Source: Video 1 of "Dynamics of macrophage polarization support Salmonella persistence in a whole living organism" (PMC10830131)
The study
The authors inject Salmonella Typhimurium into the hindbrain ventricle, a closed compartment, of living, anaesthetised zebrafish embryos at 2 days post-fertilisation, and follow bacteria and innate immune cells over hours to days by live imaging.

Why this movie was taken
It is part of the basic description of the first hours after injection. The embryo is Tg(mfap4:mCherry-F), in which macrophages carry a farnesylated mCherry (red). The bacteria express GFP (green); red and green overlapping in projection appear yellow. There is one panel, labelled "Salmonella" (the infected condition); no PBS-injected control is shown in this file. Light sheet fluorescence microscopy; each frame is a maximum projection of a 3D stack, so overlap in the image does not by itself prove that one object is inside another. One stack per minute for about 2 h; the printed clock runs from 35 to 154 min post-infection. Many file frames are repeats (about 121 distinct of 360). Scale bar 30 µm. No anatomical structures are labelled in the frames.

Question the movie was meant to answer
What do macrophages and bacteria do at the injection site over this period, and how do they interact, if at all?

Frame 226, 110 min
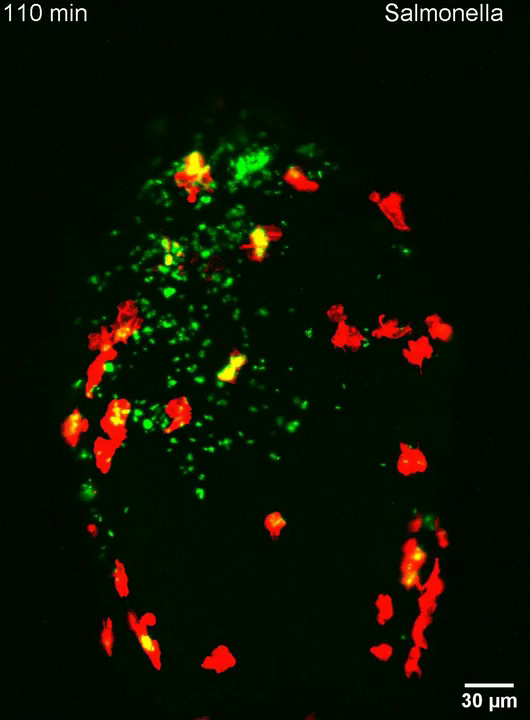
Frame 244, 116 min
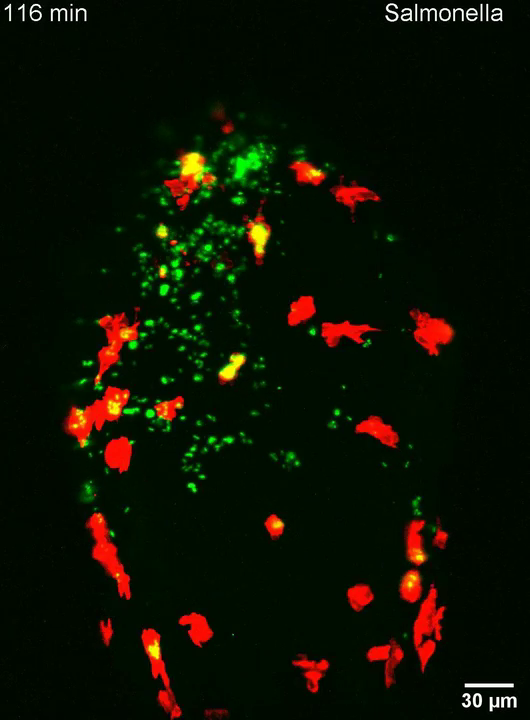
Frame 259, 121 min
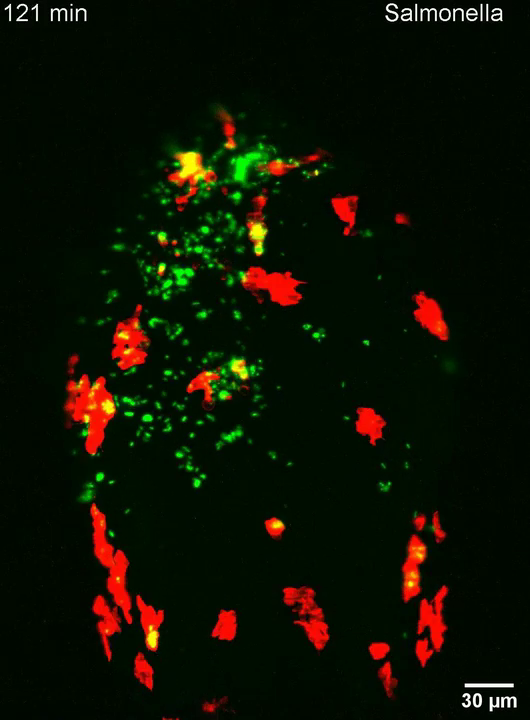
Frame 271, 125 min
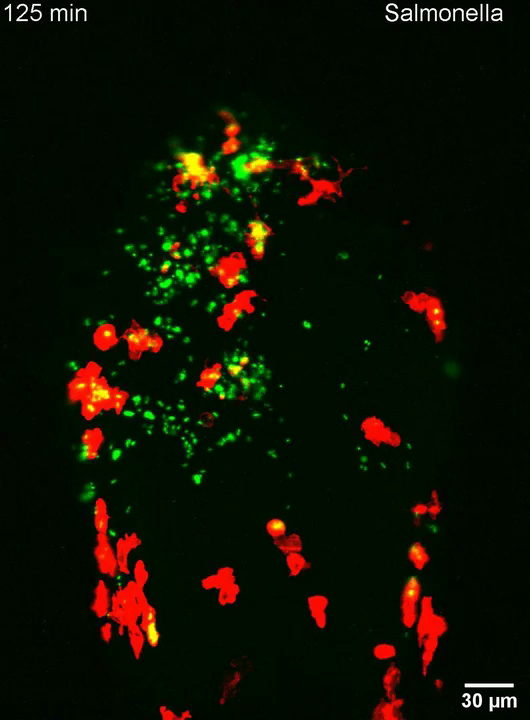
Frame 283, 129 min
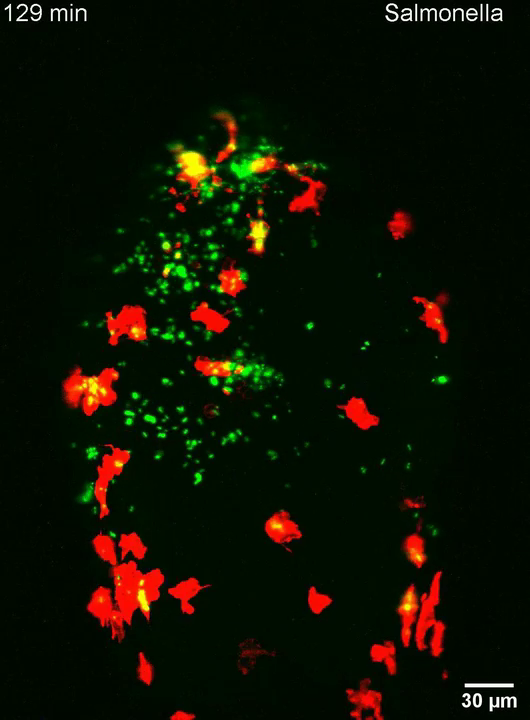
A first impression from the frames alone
A neighbouring macrophage reaches the central laden macrophage as it starts to fail, just before it ruptures. Frames: the compact GFP-filled central cell looks stable for over an hour. At about 116-119 min a neighbour moves toward it and is beside it as blebs form, and by 120-121 min its GFP is scattered. Inference: the laden cell may release a find-me or danger signal before lysis, or contact by the neighbour may trigger the rupture. It may also be coincidence in a crowding field. This is one event, and minute sampling barely resolves the order.

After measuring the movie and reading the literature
Macrophage arrives as an infected neighbour bursts
In one zebrafish embryo, an immune cell packed with Salmonella broke open just as a neighbouring immune cell arrived, but its membrane began to bleb while the two were still about 16-19 µm apart, and an arrival this well timed is expected by chance about one time in eight.

What cannot be tested here comes first. There is no death dye, no unprojected stack, no blocked signal and no second movie with bacteria at this time step. The finding is one event in one embryo, and its cause is open.

The event itself is clear. A macrophage packed with GFP Salmonella keeps a compact core until 117-118 min after infection. It then blebs, sheds thin membrane rings, and within minutes its contents become a cloud of separate green spots. The core falls from 267 px at 118 min to 98 px at 122 min. A second macrophage comes in from the lower left, is at or near contact by 119-120 min, and stays with the debris.

Contact is unlikely to have started the failure. Blebs appear at 117-118 min, when 16-19 µm of dark space separates the cells, even at a threshold that would include dim processes. Two other laden cells in the movie agree. The upper-left cell balloons and breaks up without a macrophage body nearer than about 18 µm, although thin processes reached toward it and some low-threshold gaps there are ambiguous. The upper-right cell is merged with other macrophages in projection for 21 of 45 minutes and keeps its core. That is one counterexample in each direction.

Attraction before rupture is neither shown nor excluded. In its favour, the neighbour turns at 115-116 min, before overt blebbing, and all five of its next steps point at the cell, at about 7.5 µm/min on average against 4.7 before. Against it, the same macrophage had come to 24 µm at 110 min and retreated, and the field is filling with macrophages: red area about triples from 75 to 145 min. The target outline placed at random sites with a macrophage at similar distance is reached on the same four-minute schedule in 6% of trials, and within two minutes either way in 13%. That test was built after the event was seen. Coincidence is my preferred reading at about 70%, attraction about 20%.

The paper uses the movie for recruitment and uptake only. Figure 3C contains before and after images of this cell without comment, and Figure 9 plots velocities, into whose range the neighbour's run fits. Bursting infected macrophages releasing live bacteria, and phagocytes collecting dying ones, were described in zebrafish Shigella infection; migration to dying infected macrophages is known in mycobacterial infection. What remains new is one Salmonella example resolved to the minute.

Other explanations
1. Attraction by a signal from the failing cell before visible rupture (about 20%). For: turn at 115-116 min, straight and faster run, early top blebs at 109-113 min. Against: chance 6-13%; earlier approach to 24 µm then retreat; at the upper-left cell no macrophage body came close during about 20 min of ballooning, though processes were extended. 2. Attraction to bacteria or debris in general: not separable from coincidence here. 3. Contact triggers rupture (about 4%). Against: gap at bleb onset; 1 failing cell without body contact; 1 contacted cell surviving. A thread below detection and contact at different depth are not excluded. 4. The cell is torn or eaten rather than rupturing (about 3%). Against: round membrane rings on several sides, including away from the neighbour. 5. Artefact of projection, splice or drift (about 3%). Against: regular repeats with one small within-minute change at frame 251 that alters nothing visible; surrounding bacteria do not jump.

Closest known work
PMC3764221 (opened), the nearest: Shigella in live zebrafish larvae; Video S3 notes dying infected macrophages seem to burst and release live bacteria, and Video S6 shows neutrophils collecting dying infected macrophages. Same: burst, release, attending phagocyte. Differs: Shigella, neutrophil collector, no claim of arrival before rupture. What is left as new here: one Salmonella example with a macrophage arriving, timed to the minute. PMC4819607 (opened): zebrafish M. marinum, macrophages migrate to and engulf dying infected macrophages; differs in apoptosis, granuloma and time scale. PMC4509513 (abstract only): recruited macrophages eat infected apoptotic macrophages. PMC5319838 (opened): M. tuberculosis in cultured human macrophages, dead cells picked up by others; no burst. PMC12830592 (opened): S. Typhimurium kills zebrafish macrophages, with pyroptosis and necroptosis examined by population counts; no single-cell movie found in the passages read. PMC6796833 (opened): pyroptotic and necroptotic cells engulfed in culture. PMC10943088 (opened): Pseudomonas released from lysed macrophages by electron microscopy.

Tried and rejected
My first version said the neighbour did not speed up; the step table shows a faster, straighter final run, so that statement is withdrawn. Contact as trigger: rejected on order and two comparison cells. GFP-area rise at 118 min as release before contact: rejected, since passing bacteria gave equal values earlier. Gaps at 122 and 124 min in a check, and the 117-min value of the trace in a check, are segmentation errors (merging or target fragments). Other laden cells (top-left, lower-right, mid) were not used because segmentation was poor. Upper-right gap column in a check was not used, since touching cells merge into one component; merged area was used instead. Videos 7 and 8 as replicates: unsuitable.

